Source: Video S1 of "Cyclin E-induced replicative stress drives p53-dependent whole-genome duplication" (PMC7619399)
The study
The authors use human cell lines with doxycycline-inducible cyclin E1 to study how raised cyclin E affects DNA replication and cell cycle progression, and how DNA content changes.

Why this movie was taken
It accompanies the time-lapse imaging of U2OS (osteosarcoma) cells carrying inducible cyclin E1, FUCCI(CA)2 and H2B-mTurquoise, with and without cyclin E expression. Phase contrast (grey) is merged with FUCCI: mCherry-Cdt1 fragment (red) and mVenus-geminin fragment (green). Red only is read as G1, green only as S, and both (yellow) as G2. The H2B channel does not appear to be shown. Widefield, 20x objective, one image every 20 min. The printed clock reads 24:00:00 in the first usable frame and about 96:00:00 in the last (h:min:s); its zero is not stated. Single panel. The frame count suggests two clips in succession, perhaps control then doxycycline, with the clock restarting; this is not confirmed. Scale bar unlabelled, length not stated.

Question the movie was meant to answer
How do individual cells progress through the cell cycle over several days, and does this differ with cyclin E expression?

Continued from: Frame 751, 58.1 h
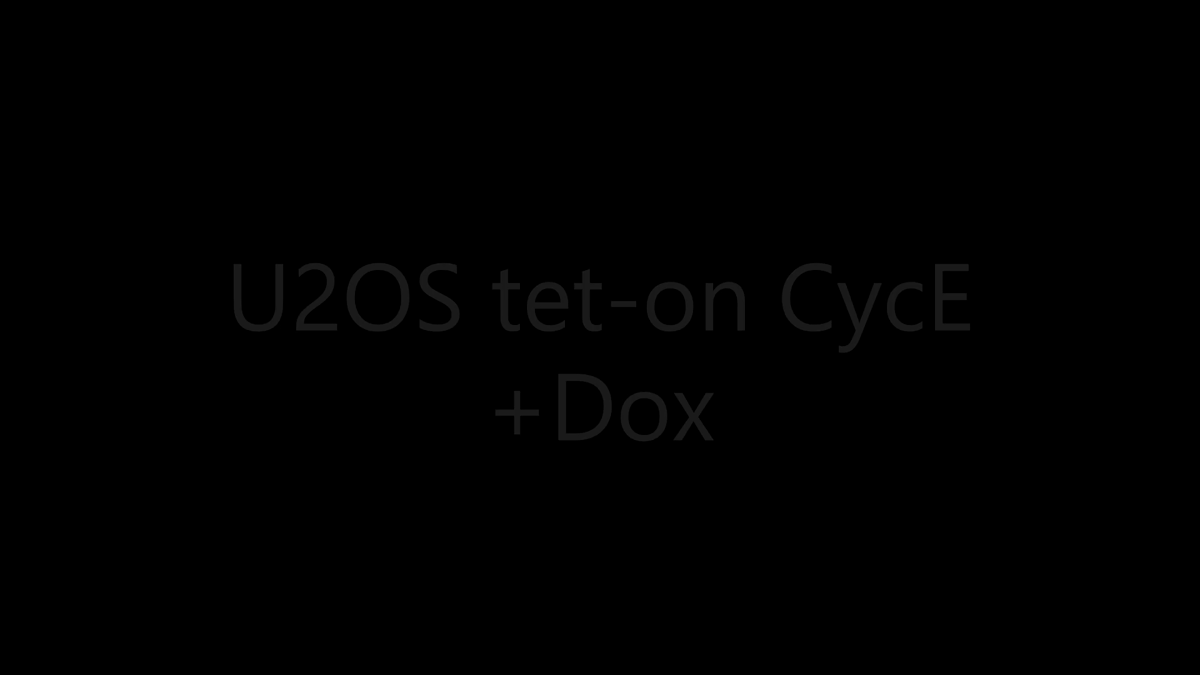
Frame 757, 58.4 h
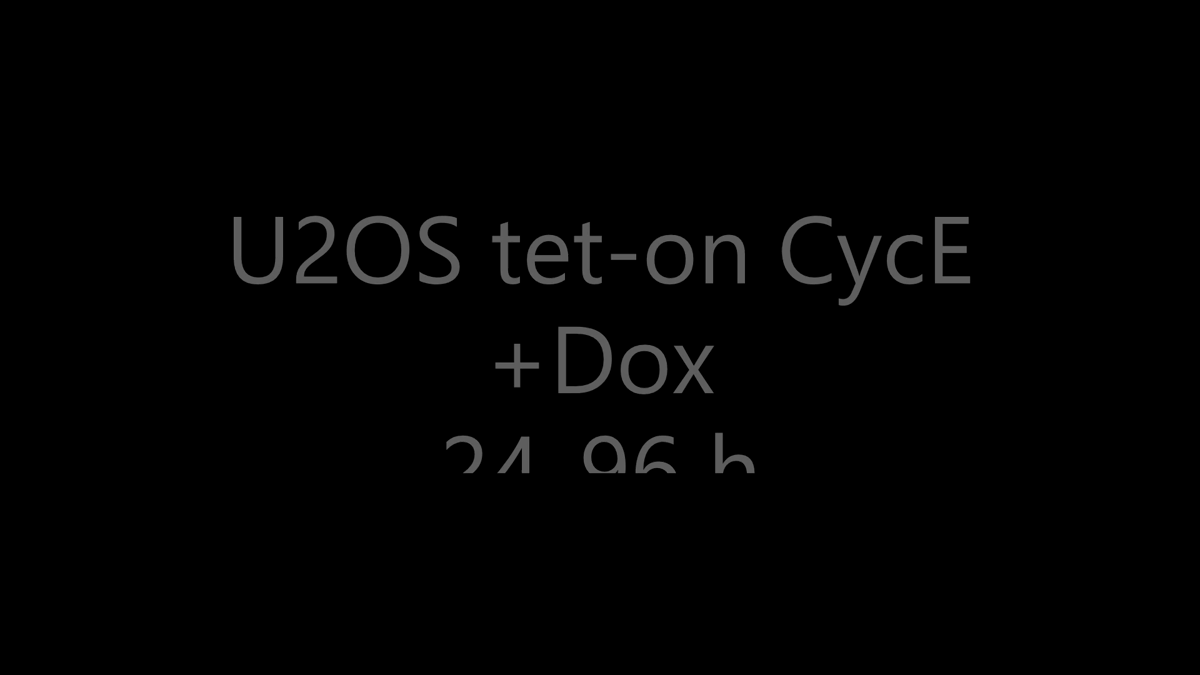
No cells are visible yet, so this interval says nothing new about their behaviour. The title card adds what reads, though partly cut off, as a 24 to 96 h window for the doxycycline-treated cells, the same span as the clock on the uninduced cells. The two populations can therefore be compared at matched times.

If zero is the time doxycycline was added, which is likely but not stated, these cells will already have had about a day of raised cyclin E when they appear. That is roughly one baseline cycle of 20 h, so part of the first response, including an early hastening of S entry, could precede the clip. Differences in density, nuclear size or the share of geminin-positive and double-positive cells in the opening frame could then already reflect cyclin E, although uneven seeding or choice of field could also produce them.

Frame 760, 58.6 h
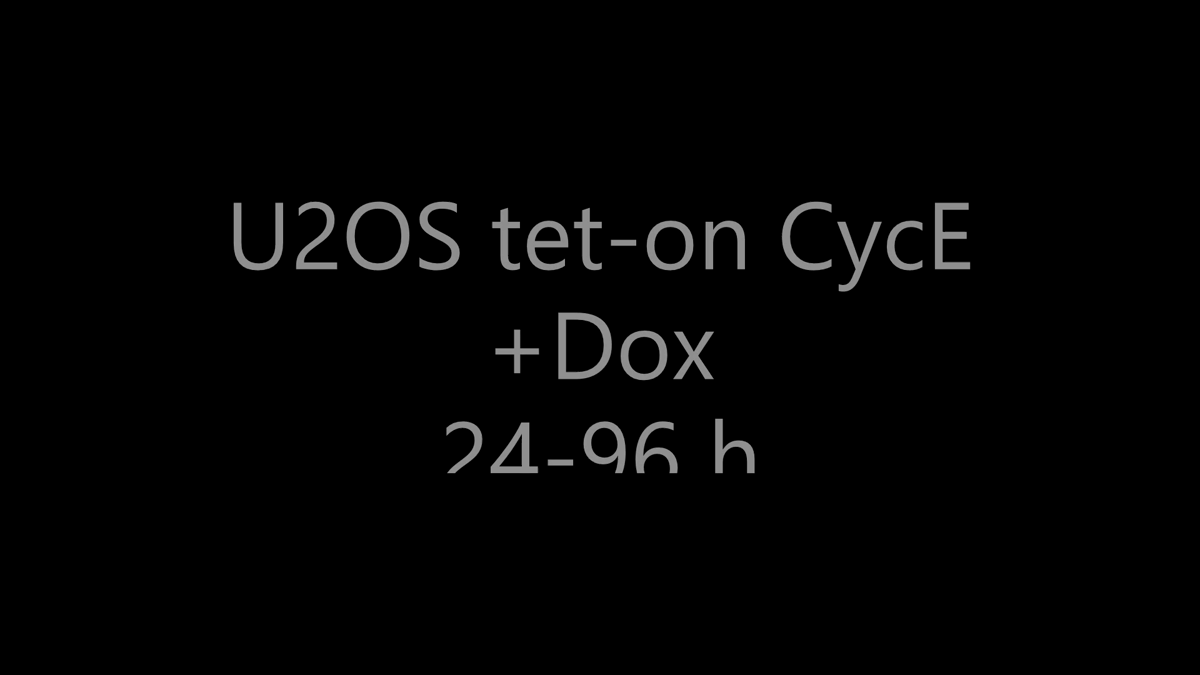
Still no cells are in view, so this interval shows nothing new about the induced population, and the elapsed-time label does not measure any biological time here. The card now reads clearly as 24-96 h, which confirms the window inferred from the cut-off text. The doxycycline-treated cells can therefore be set against the uninduced control at the same printed times. The card does not say what zero is, so about a day of prior cyclin E1 induction remains likely rather than established.

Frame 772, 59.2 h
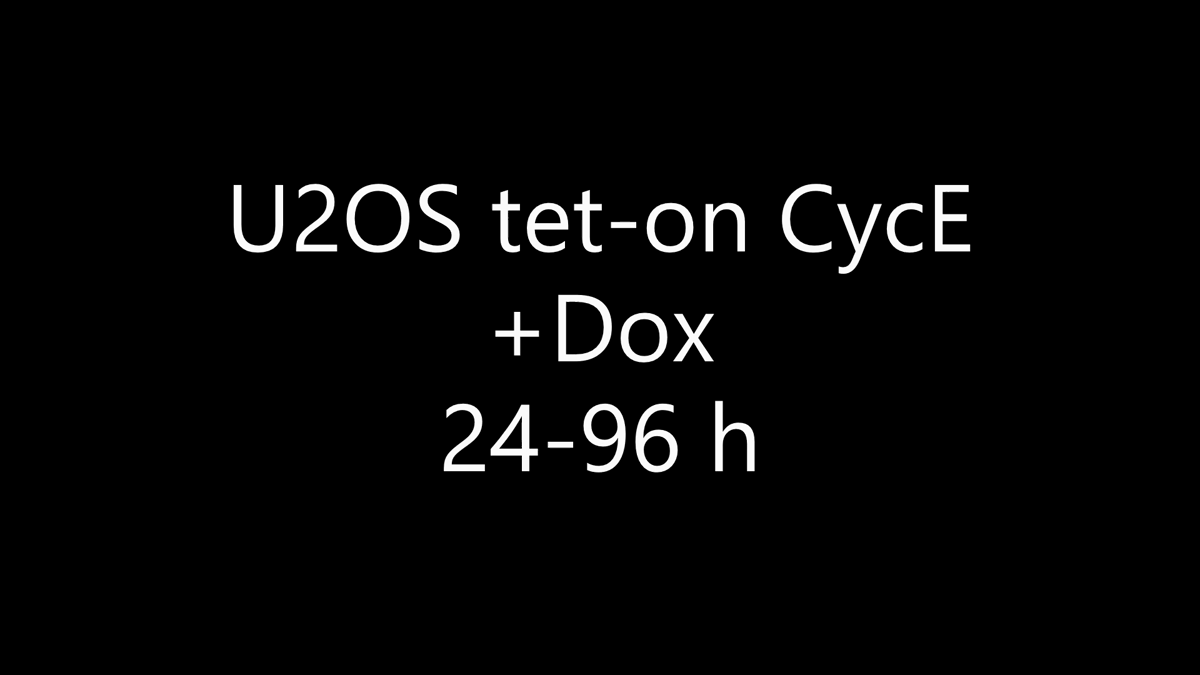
The doxycycline-treated cells have not appeared yet. Only the finished title card is on screen, so this interval shows nothing about how raised cyclin E1 affects them, and no biological time should be read from it.

Even if doxycycline was added at zero, some cells probably won't have completed a full cycle by 24 h. The control was asynchronous, with some cells staying in G1 or G2 far longer than others, and cyclin E1 itself takes time to accumulate. The opening cells could therefore be a mixture, some in their first S phase or G2 under high cyclin E1 and others already past a division.

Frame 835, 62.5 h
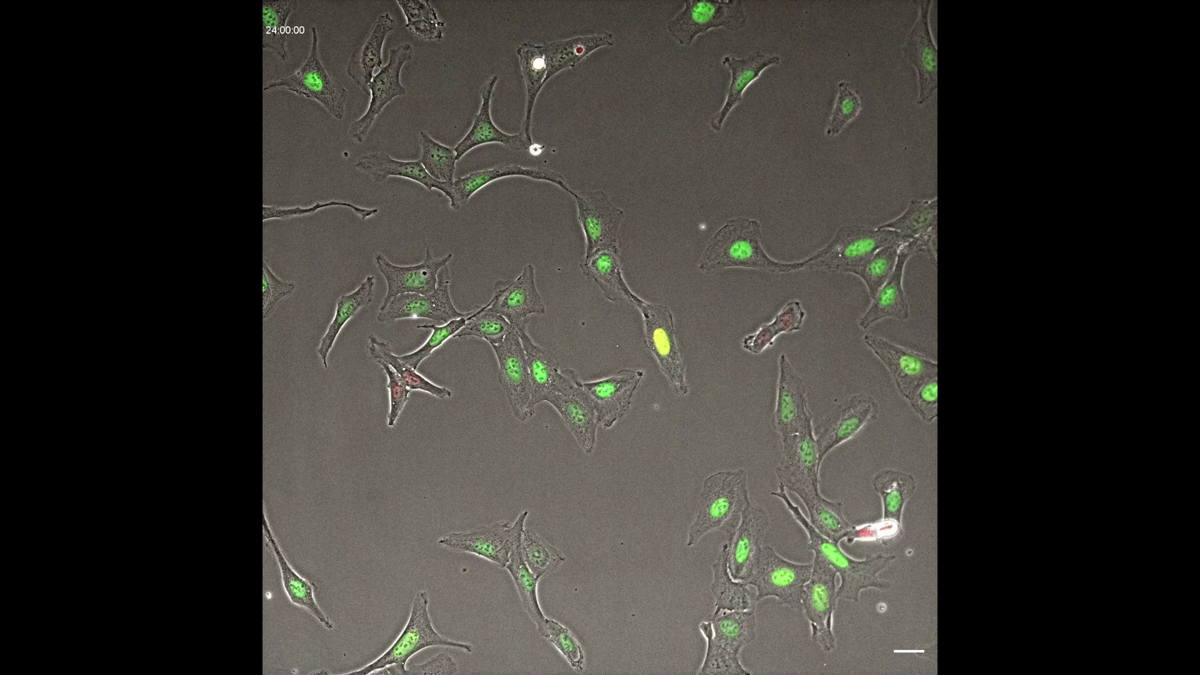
With cyclin E1 presumably induced, nearly all of these cells are past G1 at 24:00, since most nuclei carry geminin without visible Cdt1. Only six of about 54 nuclei are Cdt1-only, against 13 of 70 in the control at the same time, and all six lie as three close pairs. The pair near the right-hand cluster still looks joined, and the elongated, refractile body at lower right holds two Cdt1-positive lobes, as expected of a cell finishing division, so some cells still complete mitosis. Finding G1 only in such pairs fits cyclin E1-CDK2 driving early S entry, but a slow S phase would also enrich geminin-positive cells, and the uninduced population was geminin-weighted too.

One central nucleus is strongly double-positive. That could be G2, or a high-expressing cell crossing G1/S, as seen in the control. Nuclei are not enlarged overall, with median areas within about a tenth of the control's, so this frame gives no sign of widespread DNA doubling without division.

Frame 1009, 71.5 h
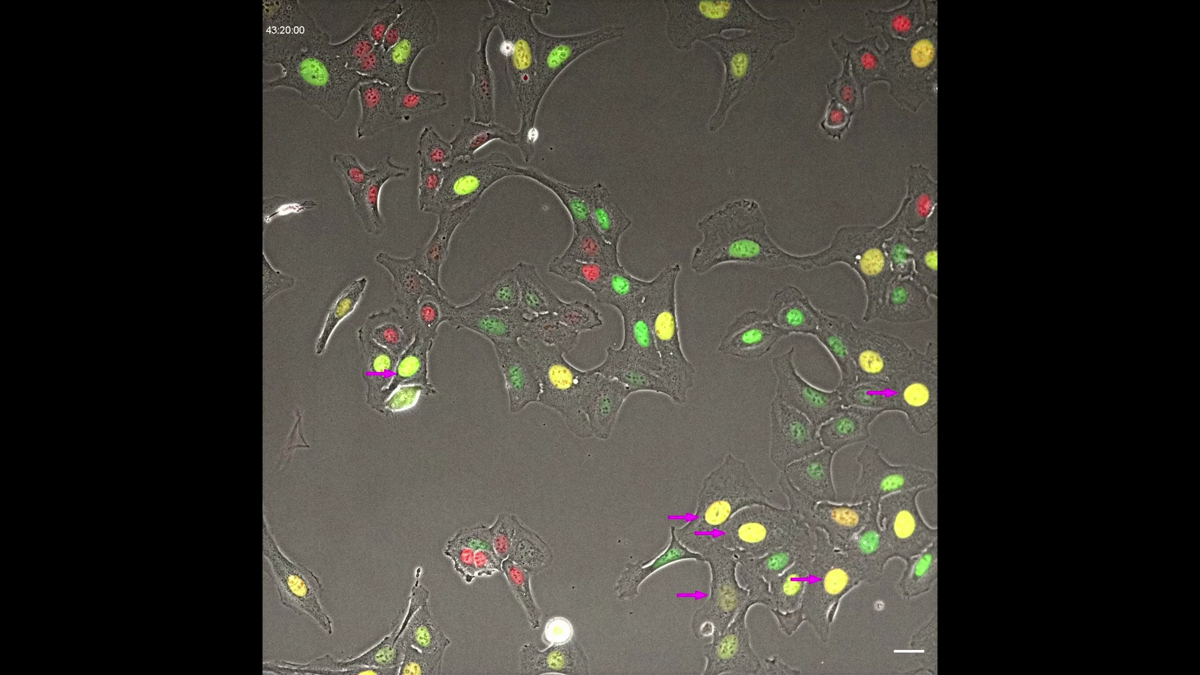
With cyclin E1 presumably induced, these cells split between two outcomes: many still divide, while others stop in a G2-like state. The central double-positive cell was in G2, since it rounds by 27:20 and leaves two Cdt1-positive daughters by 28:40, which have largely lost Cdt1 by 32:00. The joined pair near the right-hand cluster loses Cdt1 by 24:40 and builds geminin afterward, and the two lower-right cells that finished dividing at 24:20 lose it within about 2 to 3 h. G1 is thus shorter here than the roughly 6 h of the tracked control sisters, as expected if cyclin E1-CDK2 hastens S entry. A late wave of divisions leaves many Cdt1-positive cells at upper left by 43:20.

The arrowed cells behave differently. Most hold geminin and regain Cdt1 around 30:20 to 33:40, then stay flat and undivided for roughly 10 to 13 h as both signals strengthen and some nuclei enlarge. By 43:20 over a third of nuclei hold both reporters, against about 1% or fewer in the control, so replication damage activating a G2 checkpoint is plausible. APC/C has not yet cleared geminin in most of them, so skipped mitosis is not shown.

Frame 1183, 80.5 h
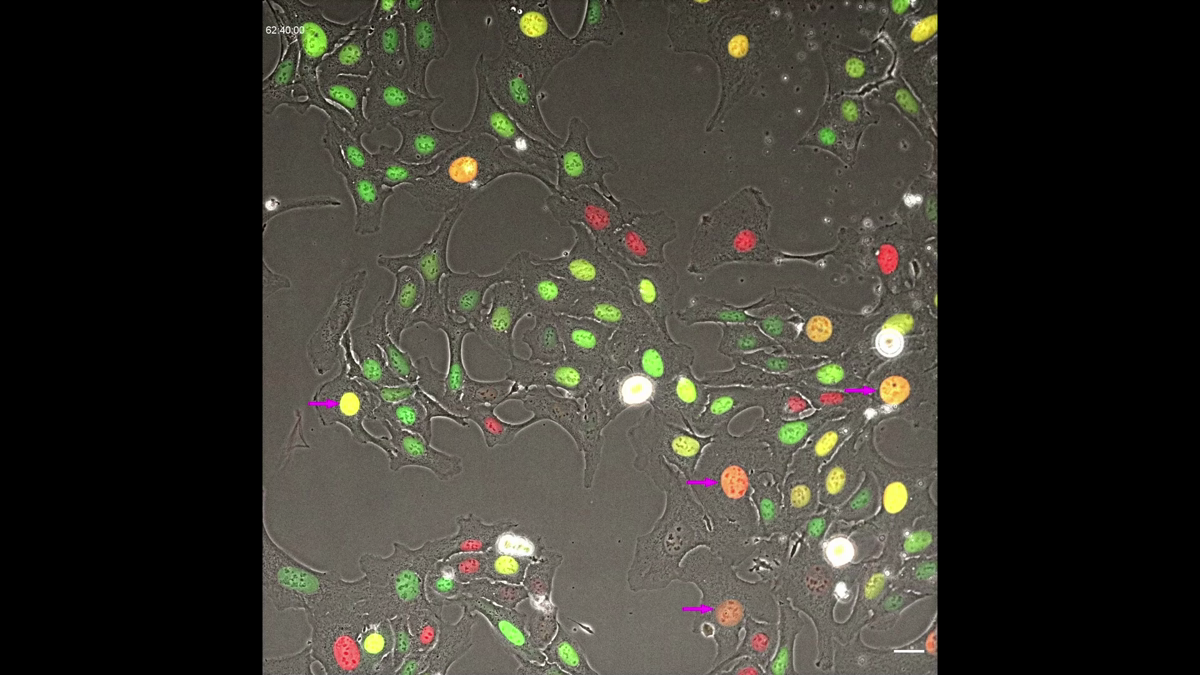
Several of these cyclin E1-induced cells now skip mitosis, and at least two start another S phase. Two arrowed cells at lower right lose geminin gradually while flat and undivided, becoming Cdt1-only by about 56:20; one loses most Cdt1 by 59:20 and the other by 62:40. The large-nucleus cell at the left edge goes further: double-positive at 43:20, mainly Cdt1-positive by 49:40, almost without reporter by 53:00, then geminin-positive by about 56:20, still with one nucleus. A second cell near it, at lower left, does the same, from Cdt1-only at 49:40 to geminin-positive at 57:40.

Geminin loss without rounding suggests APC/C-Cdh1 reactivated in G2. In RPE1 cells with damaged DNA, p53 and p21 cause just this collapse of G2 to a tetraploid G1-like state through APC/C-Cdh1 [PMC12316910]. It would remove mitotic cyclins and let origins relicense, so high cyclin E1-CDK2 could then fire them. DNA doubling is inferred, not measured.

Other arrowed cells still carry both reporters. Many neighbours divide and re-enter S normally, while a large double-positive central cell rounds by 52:40 and is still round at 62:40, suggesting mitotic arrest.

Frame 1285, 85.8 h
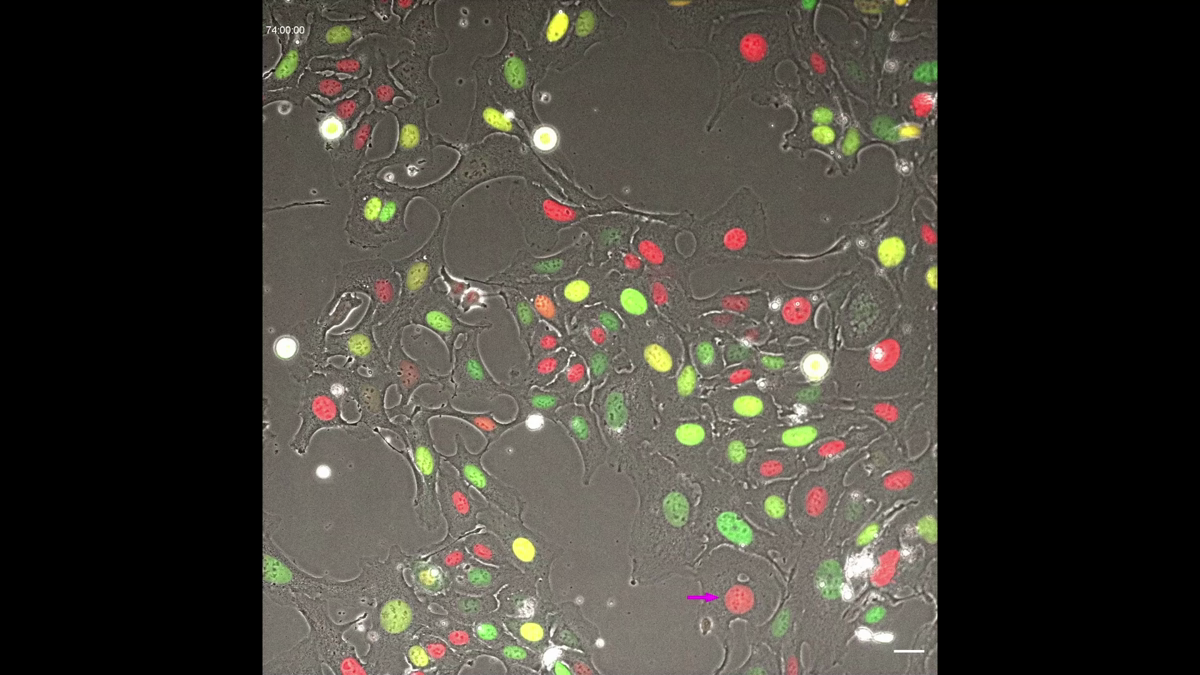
These cyclin E1-induced cells now reach a second S phase without dividing by two routes. On the first, flat G2 cells lose geminin over about 2 to 4 h, against 20 minutes at anaphase, fitting APC/C-Cdh1 reactivation. The arrowed cells at left and right become Cdt1-only by 70:20. The middle one completes the sequence, Cdt1-only by 63:40, dimming by 70:20 and geminin-positive by 74:00 with one large nucleus. The two lower-right cells that were arrowed earlier also regain geminin, by about 65:00 to 67:00. Cyclin E-CDK2 probably drives this re-entry; DNA doubling remains inferred.

The second route runs through mitosis. The central arrested cell, round for about 10 to 11 h, flattens by 63:40 around one lobed, fragmented, Cdt1-positive nucleus, then loses Cdt1 by 68:20 and regains geminin. A round cell near the right-hand arrowed cell spreads with a speckled, probably micronucleated nucleus and faint geminin by 74:00. Another, round at lower right from 65:20, becomes one large, irregular Cdt1-positive nucleus by 70:40. All three suggest mitotic slippage, although failed cytokinesis is possible. A cell beside the upper gap rounds by 69:20 and is still round.

Upper-left neighbours still divide normally around 70:20. A different round lower-right cell becomes a refractile clump, probably dead.

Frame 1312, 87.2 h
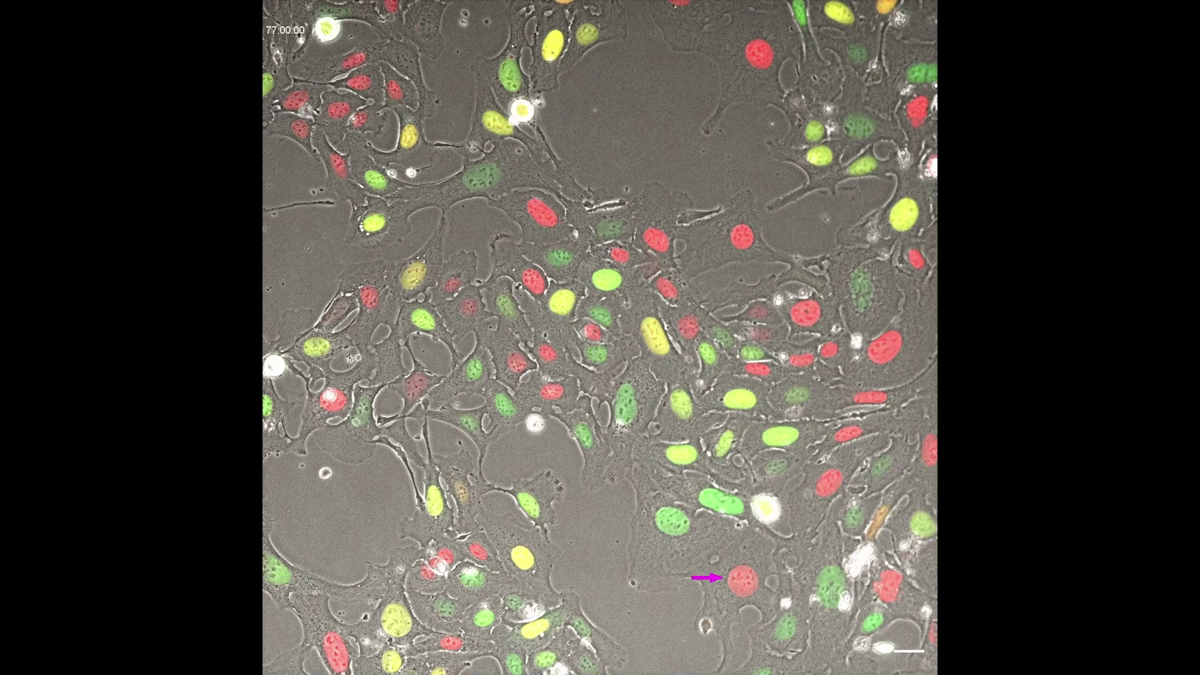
These cyclin E1-induced cells keep following different fates side by side. Division still works for some: the round, geminin-filled cell right of centre splits between 74:20 and 75:00, losing geminin abruptly, and has two small, flat Cdt1-positive daughters by 75:40. A cell at lower left does much the same.

Flat exit from G2 also continues. A mid-field nucleus carrying both reporters becomes Cdt1-only by about 75:40 without rounding, again suggesting APC/C-Cdh1 activation outside mitosis. The arrowed cell remains in a G1-like state throughout, with one large, Cdt1-positive nucleus.

Re-entry advances too: the speckled nucleus of one probable slippage cell and the middle, formerly arrowed nucleus at lower centre both gain geminin. A spread cell beside the upper gap, which lost geminin while flat and was Cdt1-only at about 68:00, also gains geminin in one large nucleus by 75:40, so it too enters S without having divided.

The round cell beside the same gap retains geminin and has now stayed undivided for at least 7 h, suggesting mitotic arrest, probably through the spindle checkpoint.

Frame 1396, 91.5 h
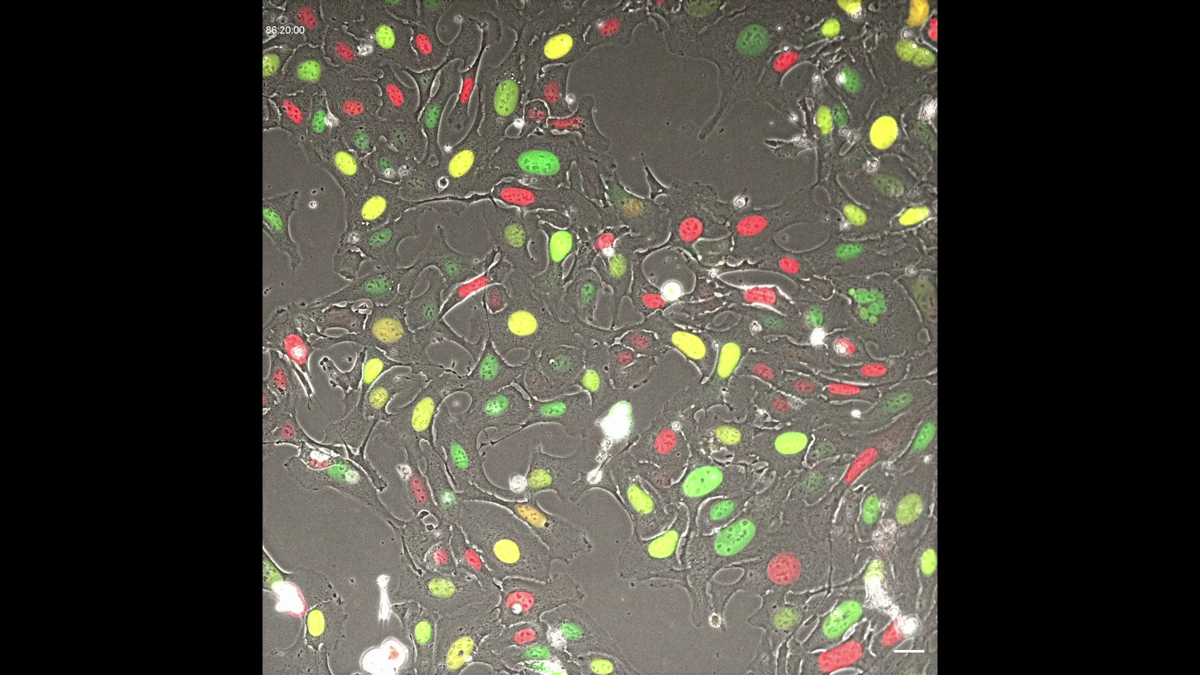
These cyclin E1-induced cells now show re-entry more clearly. Out in the upper gap, a spread cell with one large nucleus loses Cdt1 by 80:00 and carries geminin by 83:20, without rounding. The large nucleus of the former right-hand arrowed cell also loses Cdt1 by 86:20 after some 17 h in a G1-like state, probably beginning S. The formerly speckled nucleus has resolved into a cluster of geminin-positive lobes, strengthening mitotic slippage; chromosomes packaged into separate nuclei can still enter S in the same cell. By contrast, the lower formerly arrowed cell remains Cdt1-positive, so leaving G2 without division does not ensure prompt re-entry.

Several smaller cells still divide normally. The round cell at the edge of the upper gap leaves mitosis between 82:00 and 83:00, after about 13 to 14 h. It spreads as one cell holding a cluster of small Cdt1-positive nuclei, again fitting slippage with micronuclei.

The central cell that slipped from mitosis at about 63:20 and regained geminin abruptly collapses at 86:00 into a refractile body trailing fragments, suggesting that slippage and re-entry can still end in death.

